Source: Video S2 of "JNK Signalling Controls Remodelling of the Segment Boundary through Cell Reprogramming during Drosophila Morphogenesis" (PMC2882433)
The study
The authors film dorsal closure in living Drosophila embryos, when the two lateral epidermal leading edges converge at the dorsal midline, and track individual cells near the borders between segments and compartments.

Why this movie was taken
It is a high-magnification view of the A3–A4 segment boundary in a wild-type embryo, part of the basic description. Genotype: βcatenin-GFP; en-gal4, UAS-actin-CFP. βCatenin-GFP (green) is ubiquitous and outlines cells; Actin-CFP (shown red) is driven by en-gal4 in posterior compartments. Left panel: two-colour image. Right panel, black in the first frame: greyscale copy with cells false-coloured by the authors (yellow, the tracked cell MC; red, a cell of posterior-compartment origin; green, one of anterior-compartment origin). These are not the fluorescence colours. White lines mark segment boundaries; the arrowhead marks MC, a leading-edge cell of the anterior compartment. Projected confocal stacks; the printed clock runs from 0 to 128 min. Methods give 5 min between stacks for the videos in general. No scale stated for this movie.

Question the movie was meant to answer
How do individual leading-edge cells near the A3–A4 boundary behave, in position and neighbours, during dorsal closure?

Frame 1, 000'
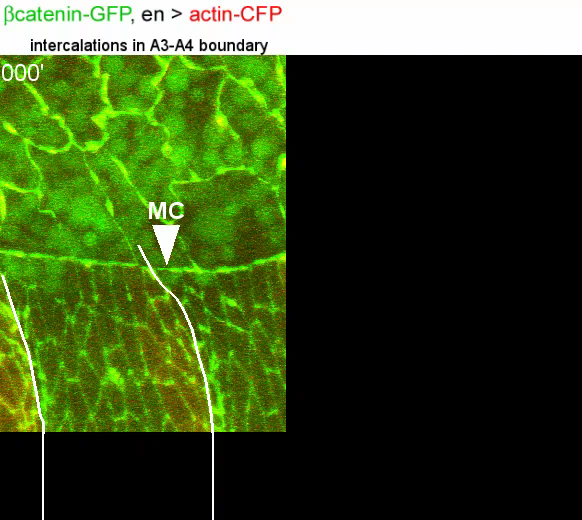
The embryo is in dorsal closure: a lateral sheet of epidermis is being drawn over the amnioserosa, the large-celled tissue that temporarily covers its back. In this process generally, amnioserosa cells contract apically and pull the epidermis dorsally, while leading-edge cells assemble a supracellular actomyosin cable that keeps the front taut. Filopodia later help match and seal the two flanks.

βCatenin-GFP marks adherens junctions, where cadherin couples cells to each other's actin. It shows broad amnioserosa cells with wavy borders, meeting narrow epidermal cells along a nearly continuous, gently curved junctional line. That smooth front suggests tension along the edge, though the cable itself is not labelled throughout. The epidermal cells are already elongated dorsoventrally, and no opposing flank is in view, so closure here is under way but unfinished.

Engrailed-driven Actin-CFP identifies posterior-compartment cells, faintly visible just anterior to each segment boundary. MC sits at the front beside the A3–A4 boundary, belonging to the anterior compartment of A4. Compartment cells normally avoid mixing, so the test is whether MC and its neighbours keep their places and contacts as the front advances, or exchange them, as the authors' "intercalations" label anticipates. A single frame cannot yet show either.

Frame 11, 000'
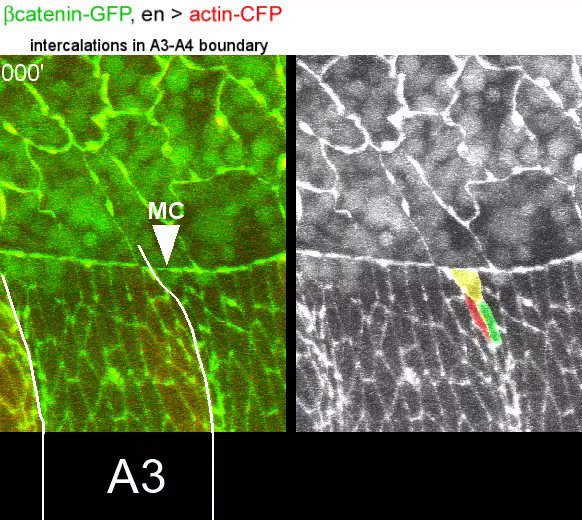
The clock has not advanced, so the tissue has not changed. The authors' cell tracing now gives the starting neighbourhood. MC is wedge-shaped, broad where it meets the amnioserosa and tapering ventrally, and only MC of the three traced cells reaches the front. Just behind its narrow end lie two slender cells side by side, one of posterior-compartment origin (A3) and one of anterior-compartment origin (A4). The segment boundary runs between them and passes along the anterior flank of MC.

MC therefore caps the boundary at the leading edge and keeps the pair behind it from contacting the amnioserosa. Its wide dorsal face might mean it is less constricted along the front than its neighbours, but shape alone cannot show tension. For either rear cell to join the front, junctions would have to be remodelled: MC would lose contact with a lateral neighbour while the incoming cell made a new junction with the amnioserosa. No such exchange is visible yet.

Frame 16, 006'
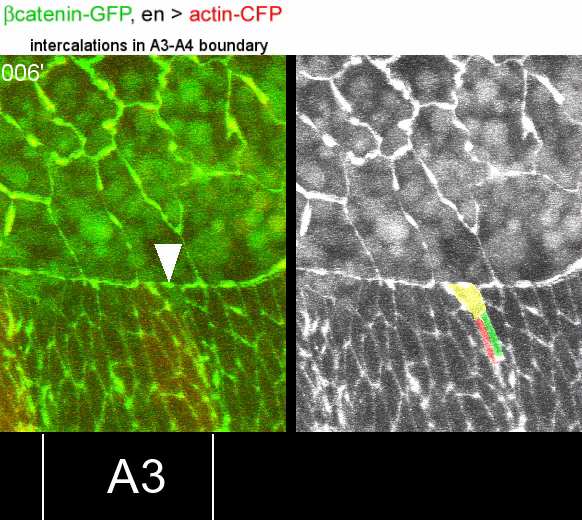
The leading edge makes no dorsal progress in this interval. Relative to the frame, the epidermal front and the traced cells behind it shift ventrally together, while amnioserosa junctions farther dorsally move much less and in mixed directions. The amnioserosa next to the front is therefore stretched dorsoventrally, by roughly 10-25%, and its looped border above MC opens out and partly fades. Drift alone would not lengthen that gap. In other studies amnioserosa cells pulse apically with periods of 1.5-6 minutes (PMC4656187), so one set contracting while cells beside the front relax is a plausible cause, but two time points cannot show a pulse, and the projection may hide some junctions.

MC keeps its neighbourhood. It still holds a similar width of contact with the amnioserosa, beneath the same amnioserosa cell, and still caps the A3 and A4 pair, whose cells look slightly slimmer. β-Catenin junctions thus transmit the movement without any exchange of contacts. Actin-CFP now shows more clearly up to the front beside MC, marking posterior A3 cells there.

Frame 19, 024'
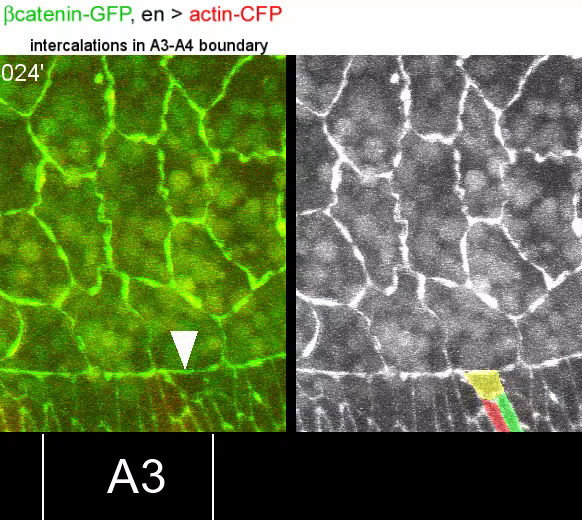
The amnioserosa row bordering the epidermis now shortens dorsoventrally, reversing much of the earlier stretch. The whole field shifts ventrally, amnioserosa included, so that movement is mostly drift. Measured against the amnioserosa, however, the front has moved closer to the next junctions dorsally, above posterior A3 and, late in the interval, above MC. This fits amnioserosa cells relaxing and then contracting, although sampling every 6 minutes could miss faster pulses.

MC keeps its place under the same amnioserosa cell but changes shape. Its contact narrows by about 30% up to 018', then nearly doubles by 024' as the cell becomes shorter and blunter. MC's apex may therefore be yielding while neighbours constrict, or gaining junction along the front; hand-traced outlines make the exact gain uncertain. The A3 and A4 cells behind it also look broader, but remain side by side and capped by MC. The front stays continuous and straightens, so MC broadens without any visible exchange of neighbours.

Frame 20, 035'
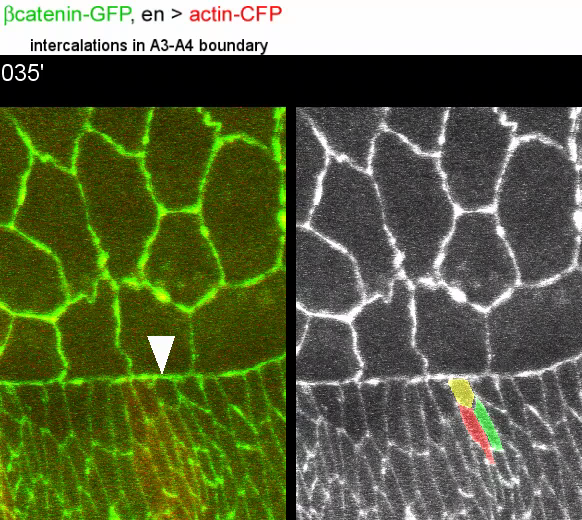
MC loses the breadth it had at 024'. Its contact with the amnioserosa shrinks by about 40%, and the wedge becomes a slim column like its neighbours. The earlier widening was therefore not a lasting gain of leading-edge junction. Apical constriction, perhaps by actomyosin along the front, could explain the narrowing, but so could a clearer outline after what looks like refocusing.

MC stays beneath the same amnioserosa cell and keeps its two neighbours. The A4 cell's tip lies against MC's posterior flank, while the A3 cell still meets its ventral end. Neither reaches the front, so no intercalation has occurred. Both look longer mainly because more ventral epidermis is in view, where the Actin-CFP stripe now clearly marks posterior A3 cells up to MC's anterior side.

The front makes no consistent dorsal progress: the amnioserosa lengthens dorsoventrally above MC but shortens slightly farther anterior. Its wavy borders are straighter, possibly from rising tension, though refocusing may contribute.

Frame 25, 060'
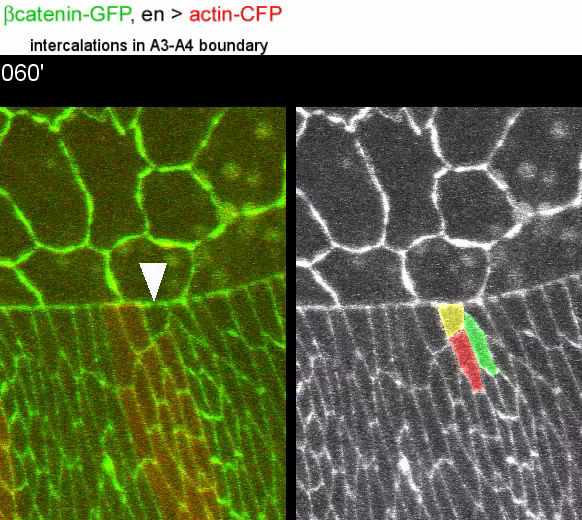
The amnioserosa is now contracting, and the leading edge makes its first clear dorsal progress since 024'. Much of the front's movement is field drift, but it also closes by about a fifth on junctions two amnioserosa rows away, mostly between 040' and 050'. The intervening cells shorten dorsoventrally and their ragged borders smooth into arcs, which suggests apical contraction with borders under tension, although improved focus could add to the smoothing. Epidermal cells behind the front look more parallel.

MC's contact with the amnioserosa widens and narrows repeatedly, with little net change. The important shift is in the A4 cell: from 040' its tip climbs MC's posterior flank step by step, and by 060' it lies just short of the front. It is probably prying in between MC and the posterior neighbour, as intercalation would require, though no amnioserosa contact is resolved. The A3 cell remains capped; its blunt dorsal end broadens against MC up to 055', then narrows as its border with MC tilts by 060'. Actin-CFP reaches the front beside MC and continues behind it but is not detectable in MC itself, so MC overlies posterior A3 cells while showing no engrailed-driven reporter.

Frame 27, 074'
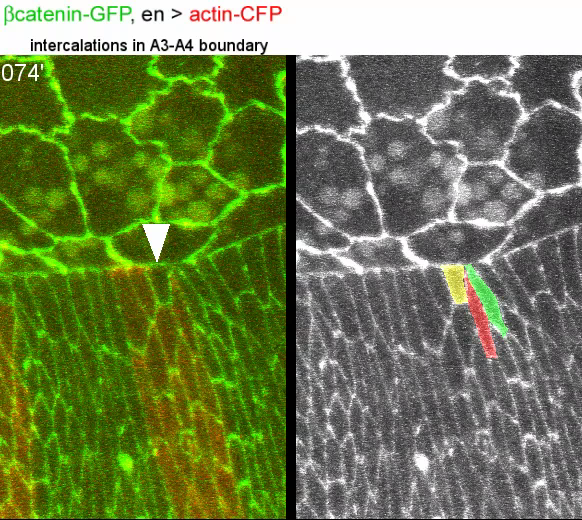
The neighbourhood around MC now rearranges, in two steps. First, the A4 cell completes the move suggested earlier: by 065' its tip has reached the amnioserosa, separating MC from its former posterior neighbour at the front. By 074' the A3 cell has followed, driving a thin point between MC and the A4 cell to the front or just short of it; any contact with the amnioserosa is at most a point, too small to resolve. MC's leading-edge contact widens at 065', then narrows below its 060' width. Junctions between MC and the A4 cell are therefore shrinking as A3 contacts lengthen, probably through actomyosin-driven junction remodelling.

MC is becoming flanked on both sides by posterior A3 cells, so the segment boundary is shifting around it. Actin-CFP at the front of the A3 cells anterior to MC rises by about a third while staying flat deeper in the same cells, consistent with cable actin building there.

Amnioserosa cells bordering the front shorten dorsoventrally by a third to a half, mostly after 065'. The epidermis behind the edge stretches at the same time: the distance from MC's front to a landmark well ventral of it grows by nearly a quarter. Closure thus advances while neighbours exchange. The coincidence does not show that one drives the other.

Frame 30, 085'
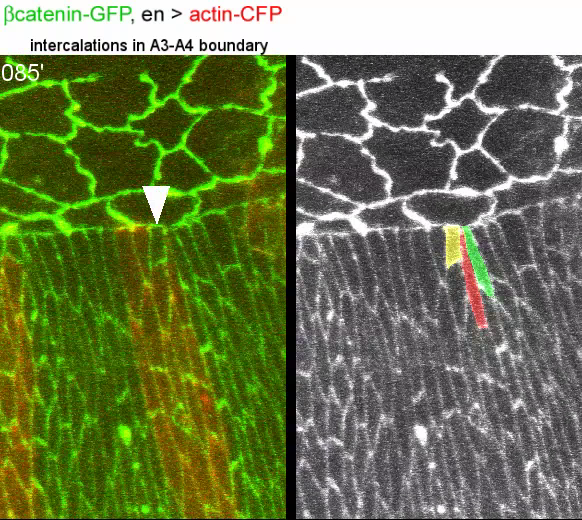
The intercalation consolidates, with no new exchange of neighbours. MC's contact with the amnioserosa narrows by about 30%, in two steps with a pause around 082', while the A4 cell keeps its small foothold at the front. Unlike MC's earlier widening and narrowing, this loss does not reverse. The A3 cell's thin tip stays at or just below the front between them and may touch it at a point, but a distinct A3 contact with the amnioserosa is still not resolved. The A3 cell lengthens by about 15%, so A3-MC and A3-A4 junctions are probably extending as MC's hold on the front shrinks.

Closure continues alongside. Dorsal amnioserosa junctions shift dorsally, but the front moves about three times as far, so the gap between them shrinks by a quarter and drift cannot explain the approach. The amnioserosa cells above MC shorten dorsoventrally, and the second-row cell clearly loses apical area, consistent with apical constriction. The front's bend posterior to MC flattens, suggesting more even tension or advance along the edge. Actin-CFP remains enriched at the front of the posterior A3 cells beside MC, consistent with sustained cable actin there.

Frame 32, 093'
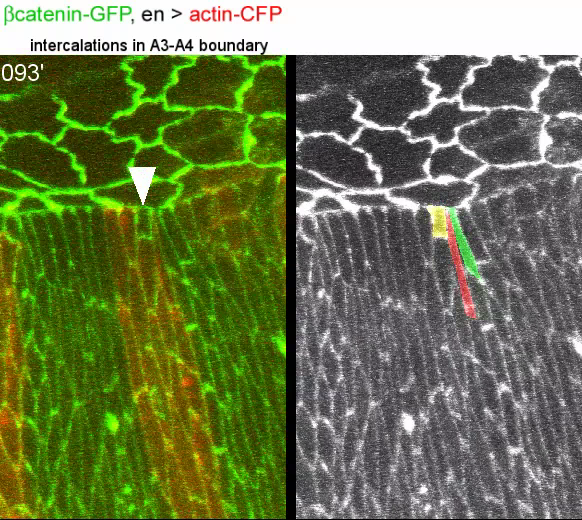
Closure continues while the new neighbourhood around MC holds. The front closes by more than a quarter on the dorsal border of the amnioserosa cell above MC, and by about a sixth on the next row of junctions. Those junctions move dorsally until 089' and then hold still, but the front moves farther throughout, so this is not drift. The amnioserosa cell over MC flattens from a rounded lens, and its anterior neighbours along the front become slivers. This fits apical constriction of the row touching the epidermis, though cells tilting or tucking under the front would look similar in a projection.

MC's contact with the amnioserosa narrows by about a further fifth by 089' and then levels off, and MC shortens dorsoventrally by about a quarter, mostly after 089', as its ventral junction rises faster than the front. The A3 cell instead lengthens slightly, mainly after 089', keeping its tip close to the front between MC and the A4 cell. Its amnioserosa contact remains unresolved. The front also outpaces more ventral epidermal landmarks by a little, so the sheet stretches slightly dorsoventrally. MC's shortening therefore runs against that stretch, probably reflecting local junction remodelling or a shrinking apex.

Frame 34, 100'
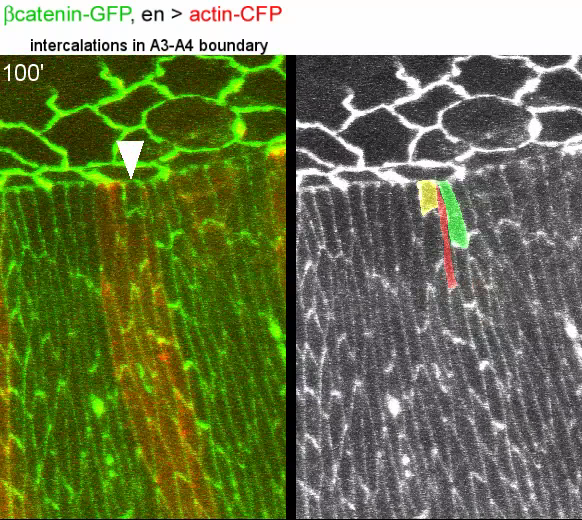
Closure continues, and the main change around MC is that the A4 cell strengthens its hold on the front. The A4 cell's contact with the amnioserosa roughly doubles, already wider at 096', and its body broadens while shortening only slightly. MC's contact also recovers by about a quarter at 096' and then holds, so the A4 cell gains without displacing MC. A4 junction along the front is probably lengthening after the initial contact, although the outlines are hand-traced. The A3 cell stays thin between them; at 100' its tip appears to stop just short of the front, so a secured amnioserosa contact remains unproven.

The amnioserosa cell over MC flattens by about a third, and the row posterior to it also thins against the front. The front gains on amnioserosa junctions, while the epidermis just behind it keeps pace and the sheet stretches only slightly farther ventrally. Closure here therefore comes mainly from the amnioserosa shortening. Larger amnioserosa cells have rounder, smoother borders, consistent with tension. Actin-CFP stays concentrated at the front of posterior A3 cells beside MC.

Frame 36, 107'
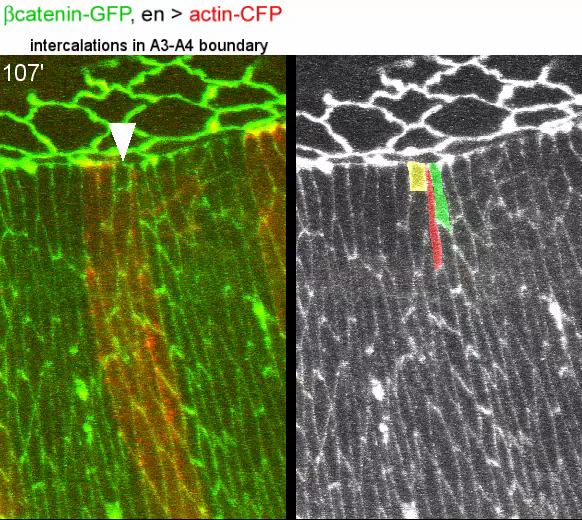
The amnioserosa contracts and closure continues, while the A3 cell's tip becomes a small blunt end, probably securing a foothold at the front. At 100' the A3 cell's tip was a point just short of the edge; by 104' it is blunter and lies almost level with the tops of MC and the A4 cell. It thins again at 107' but stays at that level. The junction with the amnioserosa is still too small to resolve. MC keeps its front contact but shortens by about 15%, after 104'. The A4 cell's contact widens at 104' and then slips back below its 100' width, so its earlier gain was partly fluctuation.

The amnioserosa cell over MC thins to a sliver, and the large second-row cell posterior to it loses about a quarter of its dorsoventral height while keeping its width. More dorsal amnioserosa junctions move little, while the front and ventral epidermis rise together. The epidermis is therefore advancing almost as a block, with little of the stretching seen before. Actin-CFP stays concentrated at the front of posterior A3 cells, and the next posterior compartment, now further into view, shows the same enrichment.

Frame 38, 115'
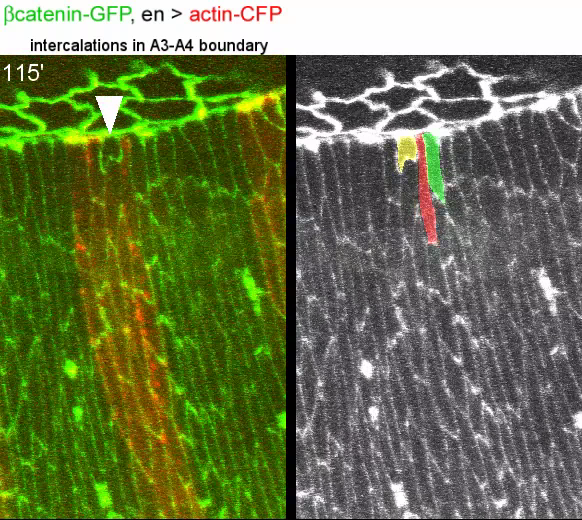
The A3 cell now has a clear place at the leading edge. Its tip is a blunt end between MC and the A4 cell by 111' and persists, somewhat narrower, at 115', when an Actin-CFP streak reaches the front there. MC keeps its front contact but is now bordered by A3 cells anteriorly, ventrally and posteriorly. The A4 cell's contact nearly doubles at 111' and keeps part of that gain, so both newcomers hold edge without displacing MC. MC's ventral junction becomes notched, with an anterior spur, perhaps because cells behind it push or pull on that border.

The amnioserosa sliver over MC disappears into one thick β-catenin line by 115', probably through extreme constriction or tucking beneath the epidermis; the projection cannot distinguish these. The large cell posterior to it loses about half its dorsoventral height as its lower border rises. The front and the epidermis behind it advance together, far ventral landmarks included, so the sheet moves as a block with no further resolvable stretch.

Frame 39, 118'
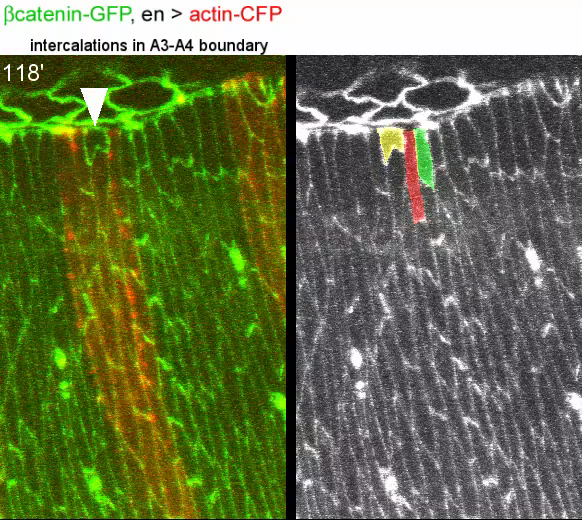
The intercalated A3 cell now holds a distinct leading-edge contact. Its front contact roughly doubles, leaving a blunt dorsal end about as wide as the A4 cell's and supporting insertion rather than a brief touch. MC's contact widens by about 40%, while the A4 cell's changes little or narrows slightly. These shares have fluctuated before and rely on traced outlines, but all three cells keep their order. The A3 and A4 cells shorten by about 10-15%, and some more ventral epidermal landmarks catch up with the front, so the earlier stretch near the edge partly relaxes.

Amnioserosa behaviour is mixed. The low cell bordering the front flattens further, but the large cell posterior to it becomes rounder and taller at nearly the same width along the front, probably a brief relaxation or reshaping within ongoing closure. A thin gap beneath the β-catenin line over A3 and A4 may be a remaining amnioserosa sliver, so the flattened row may not have been fully lost.

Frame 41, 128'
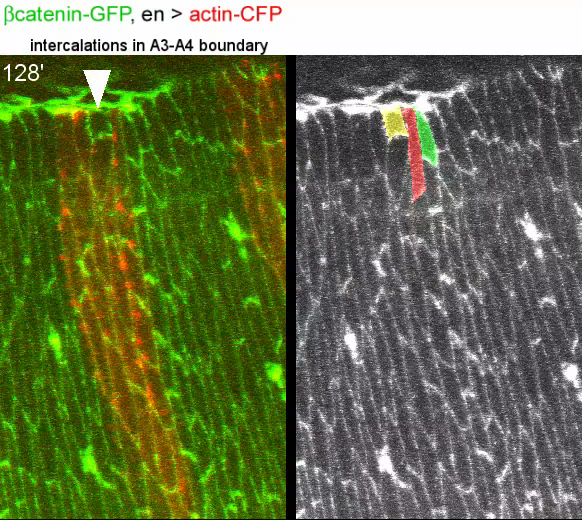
Closure continues to the end of the movie, and the exchange around MC holds in the order MC, A3 cell, A4 cell. The A3 cell strengthens its foothold: its front contact widens by about a third by 122' and keeps roughly half of that gain at 128'. MC's contact narrows by about a third, mostly by 122', undoing its earlier gain, while the A4 cell tapers almost to a point by 128'. Shares of the edge therefore still fluctuate, probably through continuing junction remodelling. MC's notched ventral border flattens as its spur retracts. MC still lacks detectable Actin-CFP, while the reporter lines both its flanks in A3 cells, so it sits within the A3 posterior stripe without showing that stripe's reporter. This does not settle its identity, because a recent switch might not yet show.

The low amnioserosa cell over MC and A3 becomes a small triangle. The large amnioserosa cell posterior to it reaches the edge of the field by 122', so whether its rounding reverses cannot be judged, and more dorsal junctions at 128' may likewise be out of view or focus rather than lost. The distance from the front to deep epidermal landmarks barely changes, so the epidermis again moves nearly as a block.

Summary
The leading-edge epidermis and the contracting amnioserosa stay coupled through β-catenin junctions, so the front can advance while cells exchange contacts. Until 035', the front made little consistent progress, and the amnioserosa beside it stretched and shortened. MC, an anterior A4 cell, capped the A3–A4 boundary and held an A3 and an A4 cell behind the edge. From 040', closure advanced: the two amnioserosa rows above MC lost more than 80% of their dorsoventral length by 118', with the largest single loss between 065' and 074'. The epidermis stretched dorsoventrally as it was drawn up, most strongly between 060' and 074', and moved nearly as a block after about 100'. The A4 cell climbed MC's flank from 040' and reached the front by 065', separating MC from its former posterior neighbour. The A3 cell then wedged between MC and the A4 cell, at or just short of the front by 074', blunt-ended by 104'–111' and clearly in place by 118'. The order MC, A3, A4 persisted to 128', although contact widths fluctuated. MC thus ended flanked by posterior A3 cells. Actin-CFP built up at the front of the A3 cells beside MC from 060' to 074', as the exchange took place. Junction remodelling probably drove the exchange, but myosin was not imaged. Closure was still unfinished, and the opposing flank was never seen.

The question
Leading-edge cells at this boundary do not all keep their places. MC stays at the front but changes segmental neighbourhood: it starts as an anterior A4 cell beside the boundary and ends within the A3 posterior stripe. Two cells from the second row, one A4 and one A3, join the edge in sequence behind it. The movie answers clearly for these three cells: compare 024' (both capped), 065' (A4 inserted), 074'–085' (A3 at or near the edge) and 118'–128' (A3 inserted). The authors' companion animation gives the same order and dates the A3 cell's first contact to 074'; here that contact is at most a point. For boundaries in general this movie answers only partly, because it shows one boundary on one flank and relies on hand-traced outlines. The authors' whole-embryo film shows a posterior cell joining the edge beside its MC at several other boundaries, and their film of an embryo with JNK signalling blocked in the anterior compartment shows both second-row cells staying behind MC, so the exchange appears to be regulated and not just a passive result of closure.

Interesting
1. MC shows no detectable Actin-CFP even at 128', matching anterior cells despite its posterior A3 surroundings. It may retain anterior identity, or have switched too recently for Gal4-driven actin to accumulate. The absence of signal is fairly certain; its meaning is not. Staining for Engrailed protein, or a faster reporter followed for longer, would distinguish these.

2. MC becomes short and blunt (from 093') while cells around it remain long and slender. Different junctional tension or adhesion might let MC admit newcomers. The shape difference is clear, the cause speculative. Laser cuts of MC's borders and live myosin imaging would test it.

3. Amnioserosa cells touching the front flatten into slivers (085'–118'), while cells farther dorsally keep broader apices for longer. The epidermis may induce local constriction, or these cells may tuck beneath it. I am confident of the flattening, not the mechanism. Unprojected cross-sections with a membrane marker would separate them.

